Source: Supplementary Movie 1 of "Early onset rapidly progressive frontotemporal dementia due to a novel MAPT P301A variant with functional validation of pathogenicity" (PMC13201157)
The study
The authors describe a patient with frontotemporal dementia who carries a tau P301A substitution. They make recombinant full-length 2N4R human tau, wild-type (WT) and P301 variants, form fibrils from it, and test fibril formation and the ability of the fibrils to seed aggregation in cells.

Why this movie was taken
It is the live-cell part of the seeding tests. HEK293T tau FRET biosensor cells make fluorescently tagged tau reporter protein (green). In this assay, diffuse green is unaggregated reporter and bright foci inside cells are read as aggregated reporter. Fibrils (10 nM) were delivered with Lipofectamine. Left panel: WT fibrils; right panel: P301A fibrils. Imaging was hourly for 48 h; the printed clock runs from 0 h to 48 h. The methods give 488 nm excitation and 500–550 nm emission, and name two possible microscopes, without saying which was used here. The file repeats many frames. Scale bar 20 µm.

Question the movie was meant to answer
Does the reporter's distribution in the cells change after fibrils are added, when, and how do the two fibril types compare?

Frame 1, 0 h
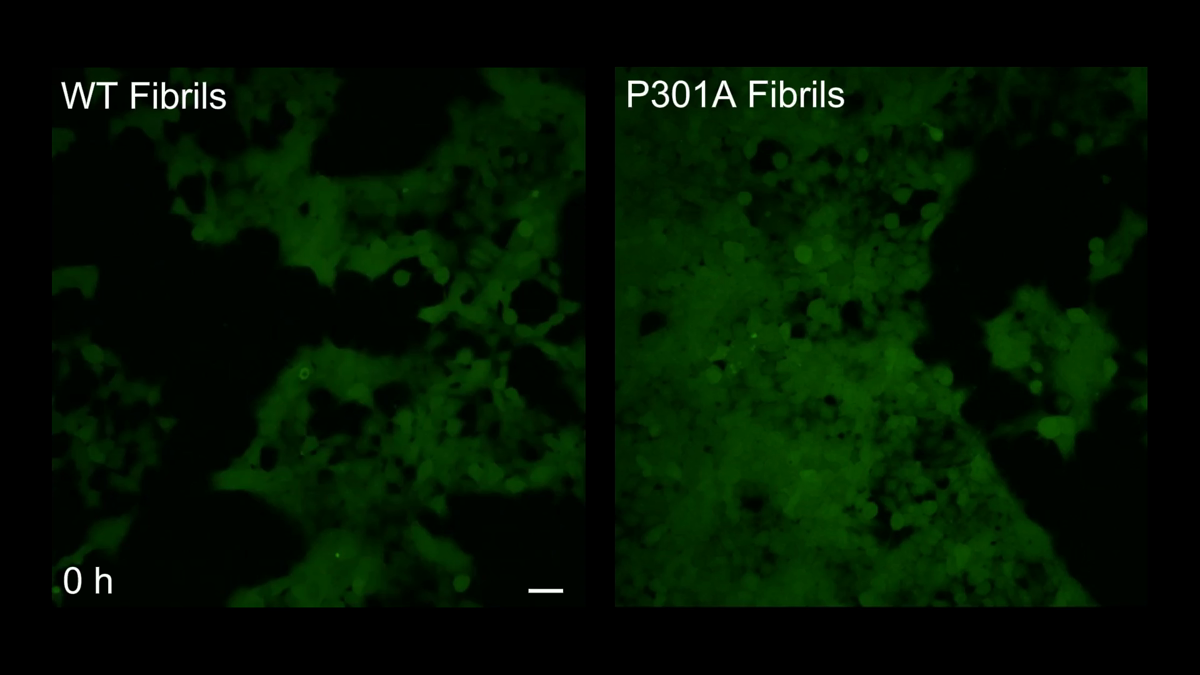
These HEK293T cells continuously make a fluorescently tagged tau reporter, which in unseeded cells stays soluble and spreads through the cell. Tau is intrinsically disordered and rarely aggregates by itself, but a fibril end can act as a template: it captures reporter molecules, folds them into stacked β-sheet, and so exposes a new end for further growth. Lipofectamine carries the fibrils across the membrane, largely bypassing natural uptake, so the test mainly probes templating inside the cell. Residue 301 lies just upstream of the aggregation-prone VQIVYK motif, and replacing its proline probably eases β-sheet packing there. The fibrils have no described label, so they would show only through the reporter they recruit.

At 0 h the reporter is still overwhelmingly unaggregated: it fills cells smoothly in both cultures, and the close-up of the P301A culture shows even signal without clear foci. The brighter rounded cells are probably dividing or loosely attached, their thickness concentrating the signal. A few pinpoints, and a small ring in the WT culture, are already present; they may be debris or rare pre-existing aggregates, and set the baseline. The P301A field holds more cells, so the fair comparison is the fraction of cells forming foci.

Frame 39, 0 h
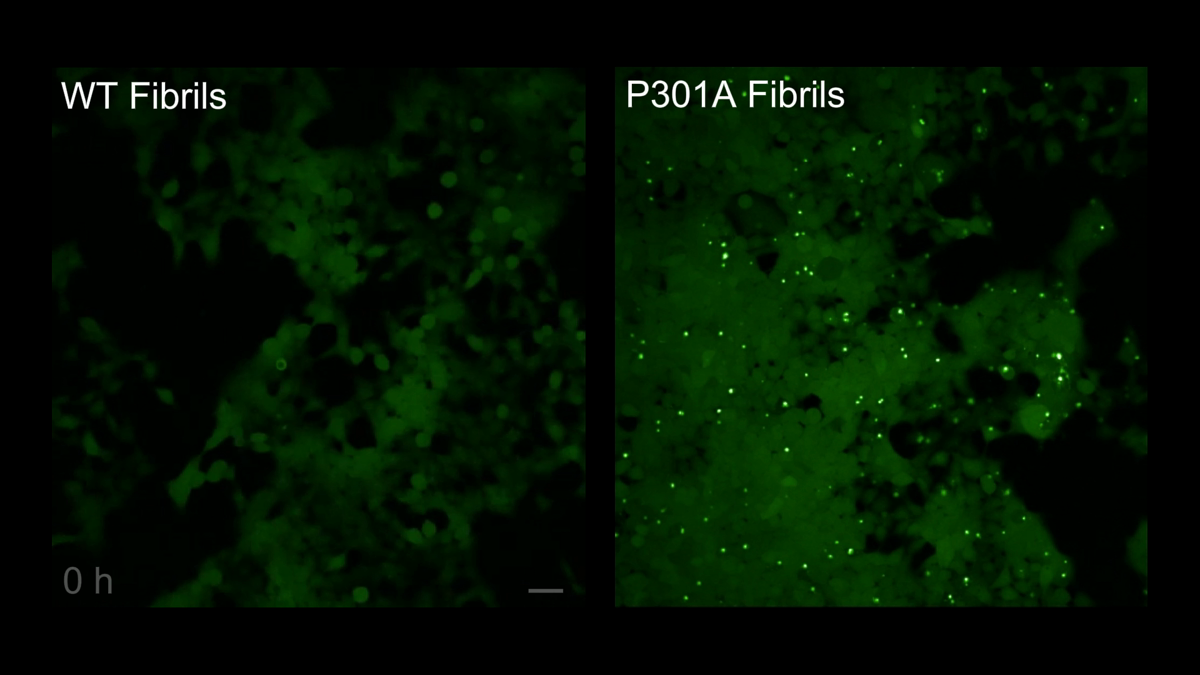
The P301A fibrils have begun converting soluble reporter into aggregates, while the WT culture shows no comparable response. Successive hourly images place this frame at about 5 h, because the fading 0 h label simply lingers until the 6 h label replaces it. New P301A pinpoints are already visible in the next image after the baseline, at about 1 h, and countable foci rise from 7 at the start to about 110 at 3 h and 155 at 5 h. They also brighten, as expected if existing templates keep capturing reporter. Seeding within hours is known in comparable cells: after Lipofectamine delivery of WT tau fibrils, one assay first detected reporter assembly at 5 h (PMC11142303). Foci emerge in scattered cells across the whole field, which suits many independent seedings better than spread from one centre. The diffuse signal persists, so much reporter is still soluble.

WT cells move and reshape their gaps, so they are active, yet their reporter stays smooth. The ring there persists without growing, which argues against an expanding aggregate. P301A fibrils may offer more growing ends or a fold that better fits the reporter; commonly used biosensor lines carry P301S (PMC8152020), which could favour such a match. Uneven delivery or reporter level could also contribute.

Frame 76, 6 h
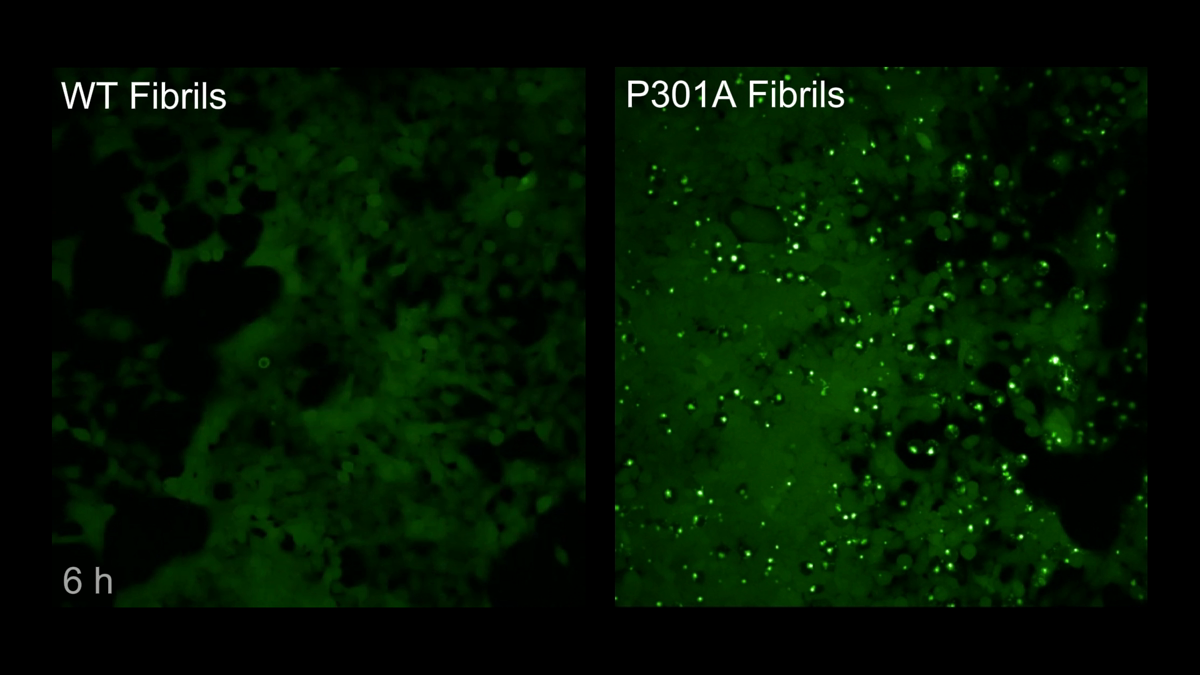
The seeded P301A cells are now drawing down their own soluble reporter as the aggregates grow. By this image, about 10 h, countable foci have doubled since 5 h, to roughly 315, and many are larger and brighter, so new seeding and growth of existing aggregates both continue. On the densely covered side, foci had no darker surround at 5 h, but by 8–10 h about four in ten sit in or beside a clearly dim patch while neighbouring cells stay evenly bright, twice the share expected by chance. That local loss fits aggregation consuming each cell's limited reporter faster than synthesis replaces it, although cell thinning or rounding could also darken these patches. Some cells hold several foci, suggesting multiple seeds or fragments of one aggregate. Several focus-bearing cells near gaps are rounded, which could reflect division, weakened attachment or toxicity.

WT cells still keep their reporter diffuse while they rearrange, and their ring remains unchanged. One WT cell is a possible exception: a spot it already held at 5 h becomes larger and brighter by 10 h. The near absence of other foci argues against transfection alone causing the early P301A response.

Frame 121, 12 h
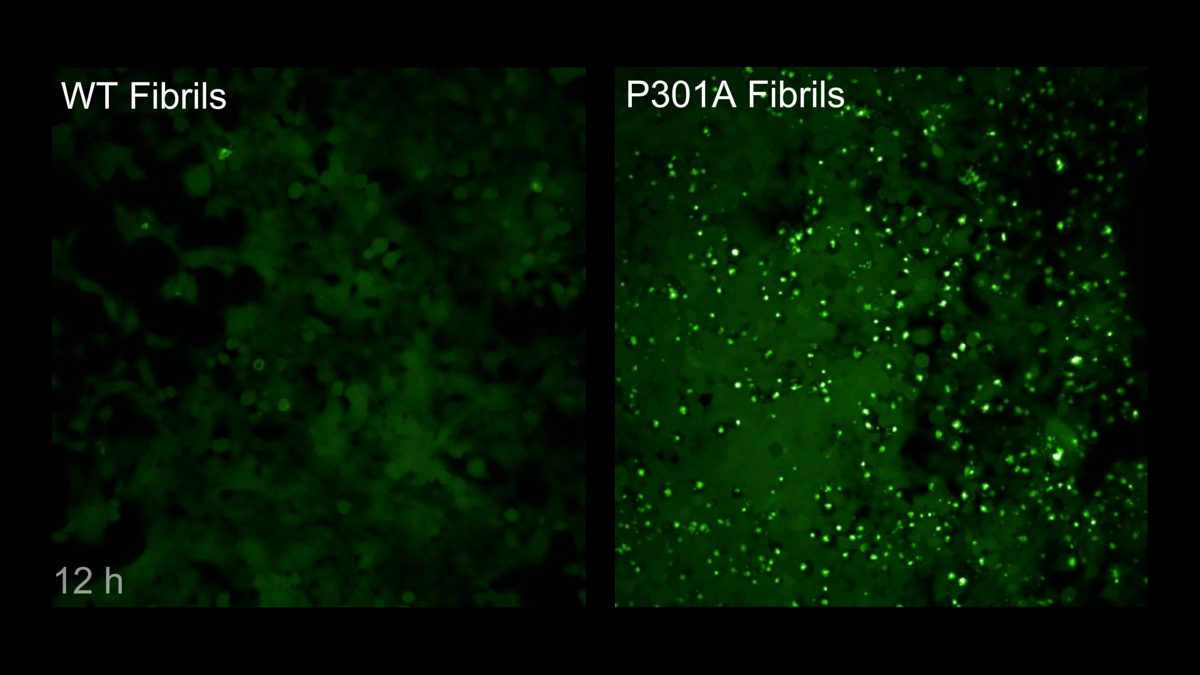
The P301A culture is moving from scattered seeding to widespread aggregation, while the WT fibrils give their first convincing seeding. By about 16 h P301A foci have risen from roughly 315 to 525. The increase is largest on the side beside the large gap, where they double, and smaller on the opposite side, which keeps a smooth background. The gap side was already sparse and dim before most foci formed there, so its darkness mainly reflects thin cell cover and says little about reporter consumption. The mix of single large foci and clusters of small ones probably reflects different seed numbers, or fragmentation that creates new growing ends. Division could also pass aggregates to daughter cells, but no inheritance can be followed here.

Focus-bearing cells occupy much of the shrinking gap, so aggregation has not stopped this population from spreading or growing. This weakens toxicity as the general explanation for the earlier rounding.

WT cells also fill their gaps and remain mostly diffuse. From about 12–14 h, however, faint specks appear inside a few cells beside the gaps and condense in place over the next hours into compact, bright foci. Growth within living, moving cells fits templating better than debris, so WT fibrils can seed, but about ten hours later than P301A fibrils. The ring remains unchanged.

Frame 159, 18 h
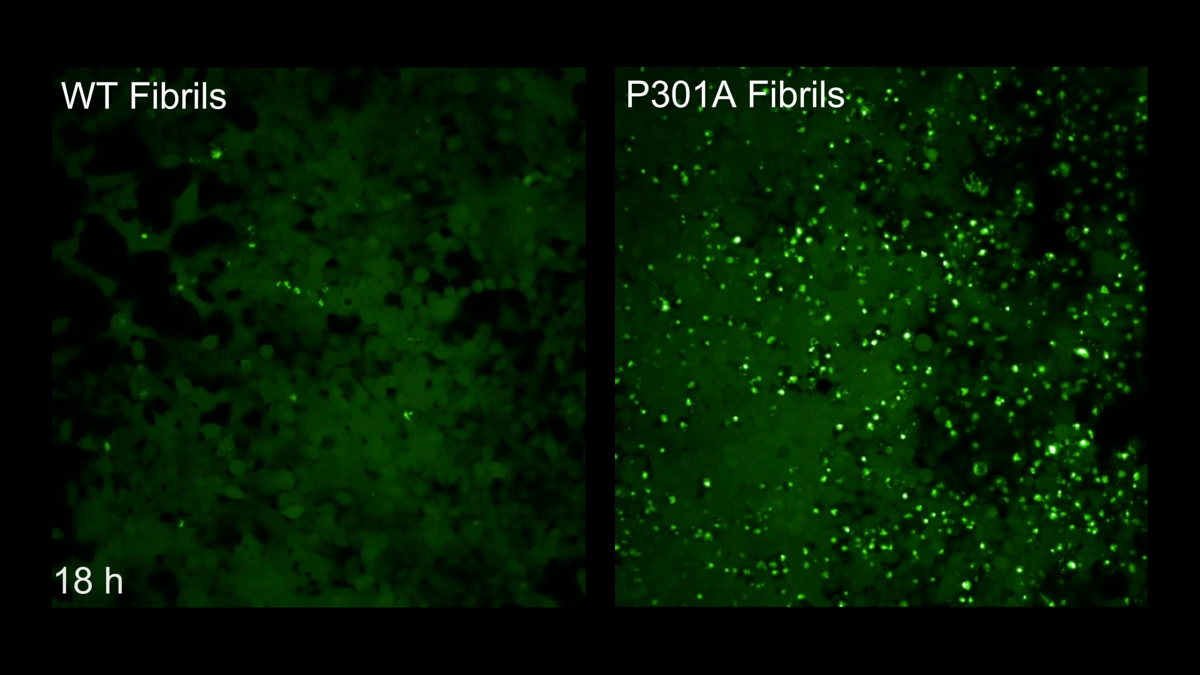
WT-fibril seeding now extends to cells inside the sheet. Within smooth WT cells, groups of faint specks appear first, then brighten over a few hours into compact foci while reporter around them stays diffuse; countable WT foci rise from about 14 to 37 by 21 h. This gradual growth in place fits templated aggregation better than arriving debris. Several specks arising together in what looks like one cell could mean multiple seeds or early fragmentation. The delay probably reflects fewer seeding-competent ends or slower templating by the WT fold; spontaneous aggregation cannot be excluded without a fibril-free control. The old ring keeps its size and neither grows nor condenses, further evidence that it is not an aggregate.

P301A cells remain far ahead and still add foci, from about 525 to 640, though more slowly than before. More than half of the increase lies on the former gap side, which cells are still covering. Many aggregates look coarser, and one branched cluster persists, so enlargement or merging accompanies the continued seeding. Diffuse reporter remains available, especially on the opposite side, so it is probably not lack of reporter that slows conversion there.

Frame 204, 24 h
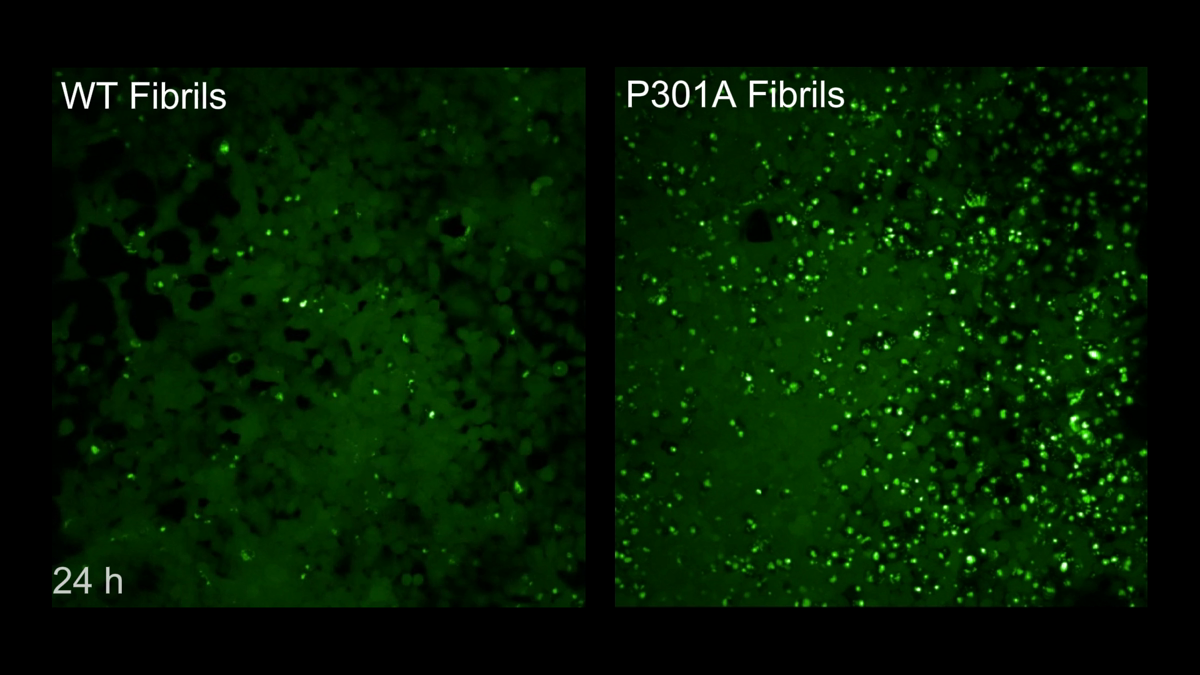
The WT culture is now in a sustained phase of seeding and growth, while P301A aggregation slows without yet stopping. WT foci roughly triple in six hours, from about 37 to 123 by 27 h. They arise in separate cells across the field, and the earlier row of specks has become a few bright, compact foci, as expected if reporter keeps adding to established templates. Most WT cells still hold diffuse reporter, so growing ends probably remain scarce, or the WT fold recruits this reporter less efficiently.

P301A foci still increase by about a fifth, to roughly 770, but unevenly. Their number barely changes on the side that was densely covered from the start, although reporter remains there, while it keeps rising beside the former gap. Active seeds may therefore have become limiting in the early sheet. The largest aggregate and the branched cluster persist, suggesting that cells are not clearing these assemblies quickly. Meanwhile diffuse signal extends into the focus-rich region as its gaps narrow, so cells with soluble reporter are spreading or multiplying there, or synthesis is replenishing the pool. This continued filling argues against widespread cell loss, despite one small new gap elsewhere.

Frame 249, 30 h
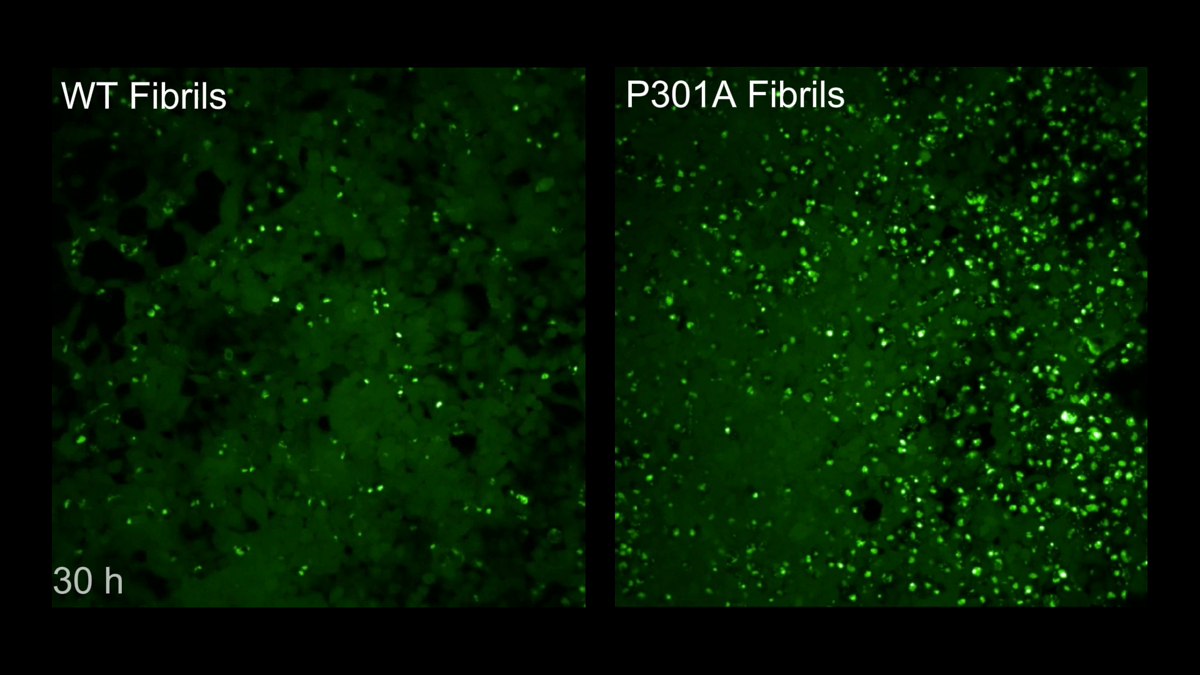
WT-fibril seeding continues at about the same pace, with roughly 14 more foci each hour, and more of them are now bright: reporter aggregates appear in many separate cells, and faint specks sharpen into compact foci. Near the centre, a few weak specks become a tight group of bright ones, consistent with several templates growing at once, through multiple seeds, fragmentation or inheritance by neighbouring daughter cells. Diffuse reporter still fills most WT cells, so monomer is unlikely to be limiting; scarce or slow templates remain the better explanation.

In P301A cells, overall abundance changes much less, by about a tenth, but foci become denser around the small gap as it closes, through local seeding, growth or inward movement of focus-bearing cells. An irregular assembly becomes a compact, very bright mass, probably by merging or packing, while a nearby bright body dims and stretches, perhaps as its cell deforms or partly leaves focus. New gaps open beside focus-rich cells, so my earlier argument against cell loss weakens locally; retraction, detachment or death could each explain them.

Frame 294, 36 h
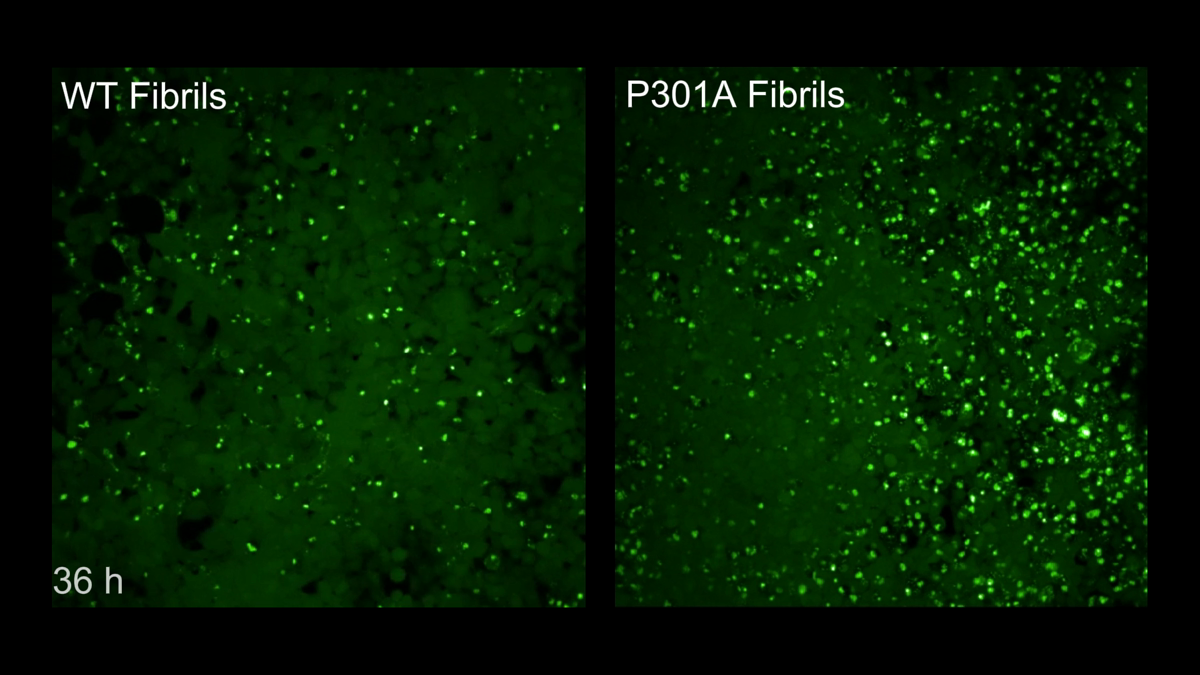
WT-seeded aggregation is still expanding, in both the number of affected cells and the growth of existing foci. Near the central group, one rounded cell with diffuse reporter develops a faint spot that brightens in place into a compact focus. This is probably templated growth inside a living cell, with the seed itself too small or too poor in reporter to see at first. The central foci persist but drift apart as their cells move, so some spread of aggregates across the field is transport rather than new seeding. WT cells close several gaps, and most keep their soluble reporter.

P301A cells stay near their plateau, still carrying far more foci and keeping the largest masses. The stretched body noted earlier becomes a round, speckled structure, possibly a cell packed with many small aggregates or a dying, fragmenting one. Focus-bearing cells have largely refilled the neighbouring gap, so temporary retraction or movement now explains that gap better than lasting cell loss.

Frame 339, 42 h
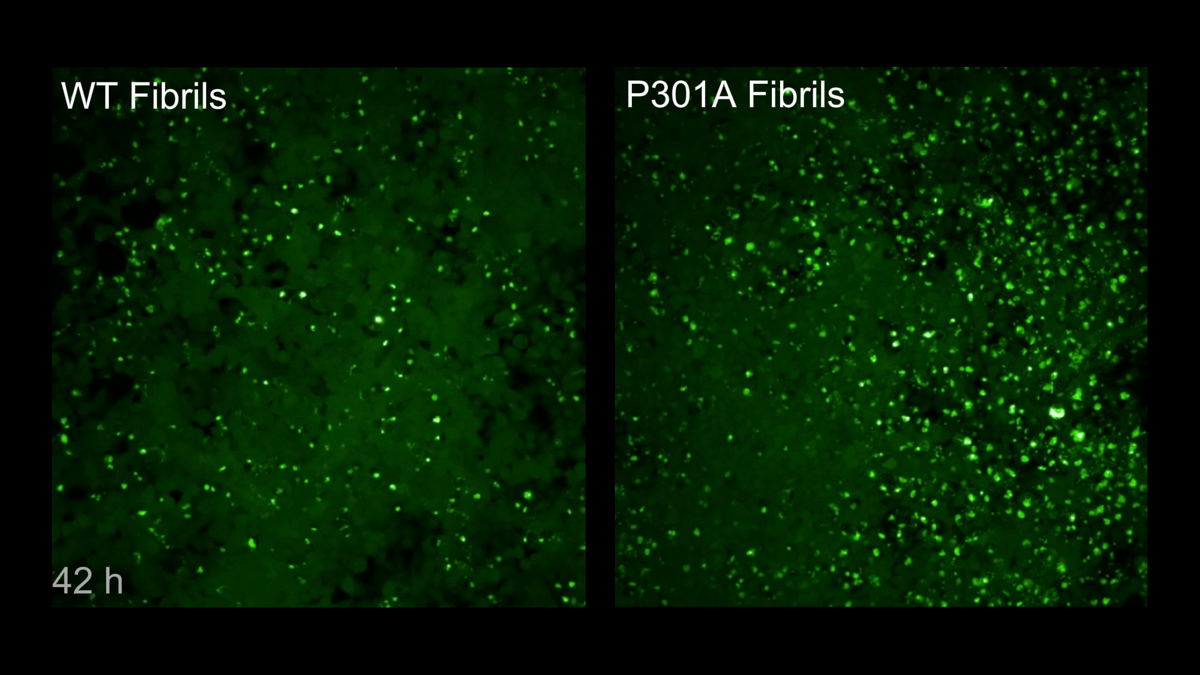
WT-seeded aggregation is still recruiting new sites at an almost unchanged rate, while established aggregates also grow. WT foci rise from about 300 to 380, spread across all parts of the field. The brightest central focus, which began as a faint spot in a rounded cell, enlarges and brightens in place while its neighbours shift around it, as expected if an existing template keeps capturing reporter from a cell that is still making it, although merging of close aggregates could add to this. Other WT cells show a different form: fine specks in strings or loose rings, possibly around a nucleus or along a cell edge. These may be many small templates produced by fragmentation, and then some of the new foci would not mean newly affected cells. In other tau biosensor cells, inclusion shape serves as a rough guide to strain (PMC6289568), but shape alone cannot identify a fold here. Most WT cells still hold soluble reporter.

P301A cells have reached their plateau, at about 930–950 countable foci, and the largest mass persists. The round speckled structure loosens into an irregular cluster of specks that stays in the same place, which fits a cell packed with small aggregates flattening or breaking open. Dark space opens again near the outer focus-rich cells, so their cover remains unstable, through movement or loss.

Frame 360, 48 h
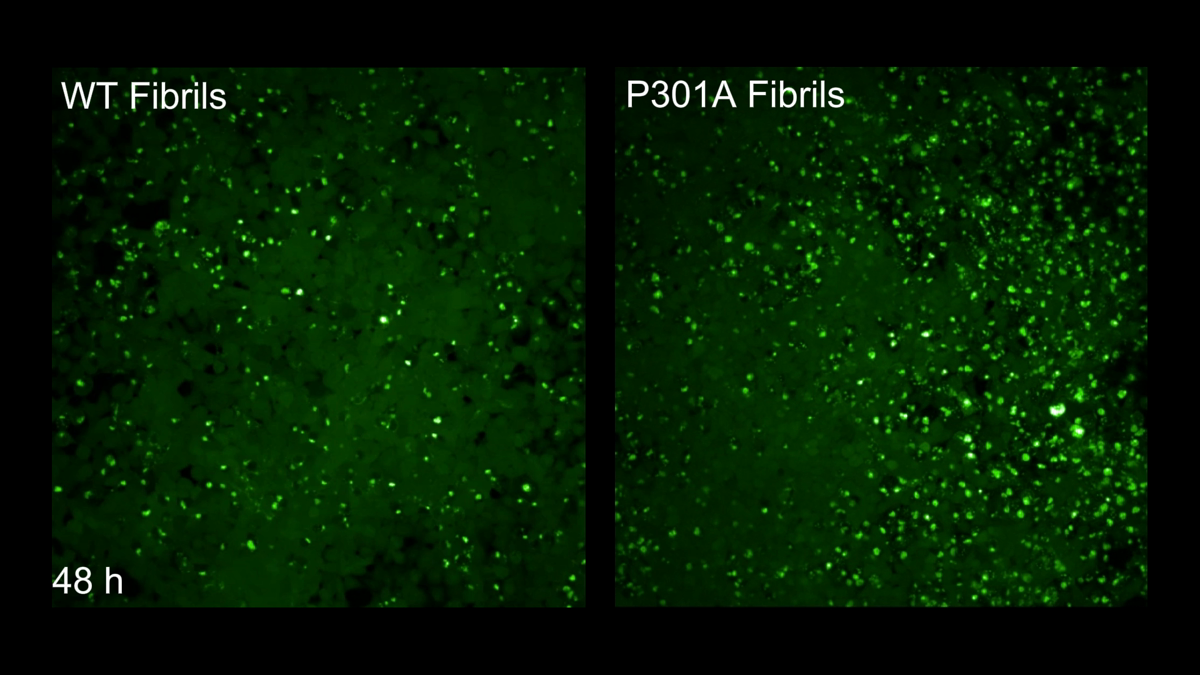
WT-seeded aggregates are still multiplying at the end of recording, by about a dozen foci an hour and without a clear slowdown; the fine-speck form is now conspicuous. A short string of specks in the lower WT field spreads into a loose cloud without condensing into one focus. Fragmentation could be supplying new ends while division or cell movement distributes them, though a flattening cell would also spread them out. Elsewhere compact foci persist as their cells shift, and some sit inside rounded cells that still hold diffuse reporter, so aggregation has not used up the soluble pool there.

P301A cells stay at their plateau, and the largest mass endures, with no sign of rapid clearance. Soluble reporter remains on the less affected side, though about a fifth dimmer than at the start, so scarce active seeds or uneven delivery may limit conversion there.

Over 48 h, P301A fibrils therefore seeded earlier and more extensively, while WT fibrils seeded later and had not caught up: at the end the P301A field holds about 2.3 times as many foci, with both fields almost fully covered by cells. Without single-cell counts or matched delivery, the movie cannot separate fold, end number and uptake.

